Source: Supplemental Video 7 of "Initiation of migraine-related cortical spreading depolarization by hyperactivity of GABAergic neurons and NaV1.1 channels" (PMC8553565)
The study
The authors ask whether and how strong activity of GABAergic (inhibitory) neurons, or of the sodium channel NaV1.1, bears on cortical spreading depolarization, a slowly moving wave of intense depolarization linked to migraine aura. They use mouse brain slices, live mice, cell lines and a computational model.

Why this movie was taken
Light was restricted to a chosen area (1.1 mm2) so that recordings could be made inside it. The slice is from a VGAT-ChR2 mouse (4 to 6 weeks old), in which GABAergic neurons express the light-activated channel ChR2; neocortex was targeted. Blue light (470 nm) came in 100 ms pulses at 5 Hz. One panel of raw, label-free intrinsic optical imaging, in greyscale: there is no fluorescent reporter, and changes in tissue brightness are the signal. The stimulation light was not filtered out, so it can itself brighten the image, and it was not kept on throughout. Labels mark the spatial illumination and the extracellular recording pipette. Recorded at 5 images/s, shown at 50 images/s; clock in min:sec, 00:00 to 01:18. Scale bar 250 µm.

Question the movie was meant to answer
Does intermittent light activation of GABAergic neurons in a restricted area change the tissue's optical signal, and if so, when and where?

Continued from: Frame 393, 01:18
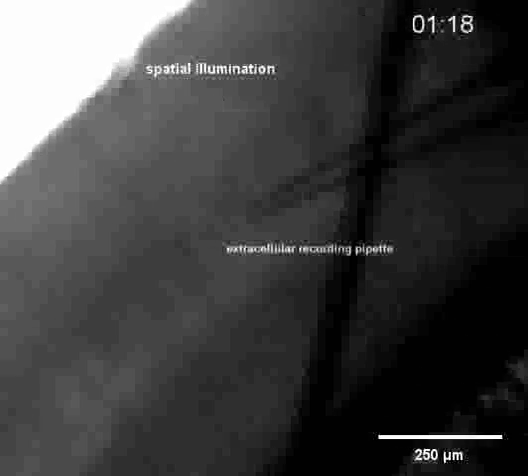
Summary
In this neocortical slice, light makes ChR2-expressing GABAergic neurons fire. GABA then restrains pyramidal cells, but each spike also adds potassium to the shared extracellular space. Pumps, astrocytes and diffusion remove it; if they fall behind, neurons can depolarize together and swell. This is known biology; the movie shows only brightness.

From the first second to 01:18 a straight-edged patch lights and fades about every two seconds. This is stimulation light; the regular alternation fits 5 Hz pulses drifting against a 5-per-second camera, so interneurons were probably driven throughout. For over 70 seconds no front appears.

At 01:15–01:17 a crescent brightens beside the pipette shaft, inside the patch. The light is last seen at 01:18, about a second after the crescent is clear. The file continues to 01:40, and the crescent becomes a ring that spreads through cortex in darkness: almost certainly spreading depolarization. Notes that stop at 01:18 see only its start.

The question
Yes. A tissue response begins about 75–77 seconds into intermittent illumination, on the pial side of the pipette shaft, probably in layer 2/3. It then expands as a curved front at about 2 mm/min along the layers, close to the 2.1–2.4 mm/min measured in similar slices (PMC12136302). It leaves the patch near the pia at about 01:20, along the layers at about 01:28, and across the remaining border at about 01:33. The front is about 10–20% brighter than earlier dark images, and the cortex behind it partly recovers.

The instant, straight-edged brightening is only light. The front is curved, slow, continues after the light ends and enters unlit cortex, so it propagates by itself. The movie fits GABAergic activation triggering the wave, but has no ChR2-negative or unstimulated slice, and shows neither potassium nor the pipette's slow potential.

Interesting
1. Before the wave, the superficial and middle depths of the lit area brighten slowly, by about 2–3% between 00:18 and 01:12, while the deepest lit cortex and unlit cortex barely change. Cells and astrocytes may be swelling as potassium builds up; subthreshold potassium puffs cause small, slow optical changes elsewhere (PMC10408042). Stray light could mimic it. Confidence is modest. Uncompressed dark images with a potassium electrode, repeated in ChR2-negative slices, would test this.

2. The wave starts near the pipette, although the whole patch is lit. Local damage by the pipette, or denser interneurons and stronger light at that depth, could lower the threshold there. The location is fairly certain, the reason a guess. Repeating without a pipette, or with it elsewhere in the patch, would tell.

3. The patch measures only about 0.4–0.6 mm² by the scale bar, against the stated 1.1 mm², and cortex just outside also brightens when it is lit. Scattered light may therefore recruit interneurons beyond the border. The spread of light is fairly certain, its effect on cells is not. Interneuron recordings at increasing distances, with varied patch sizes, would test it.

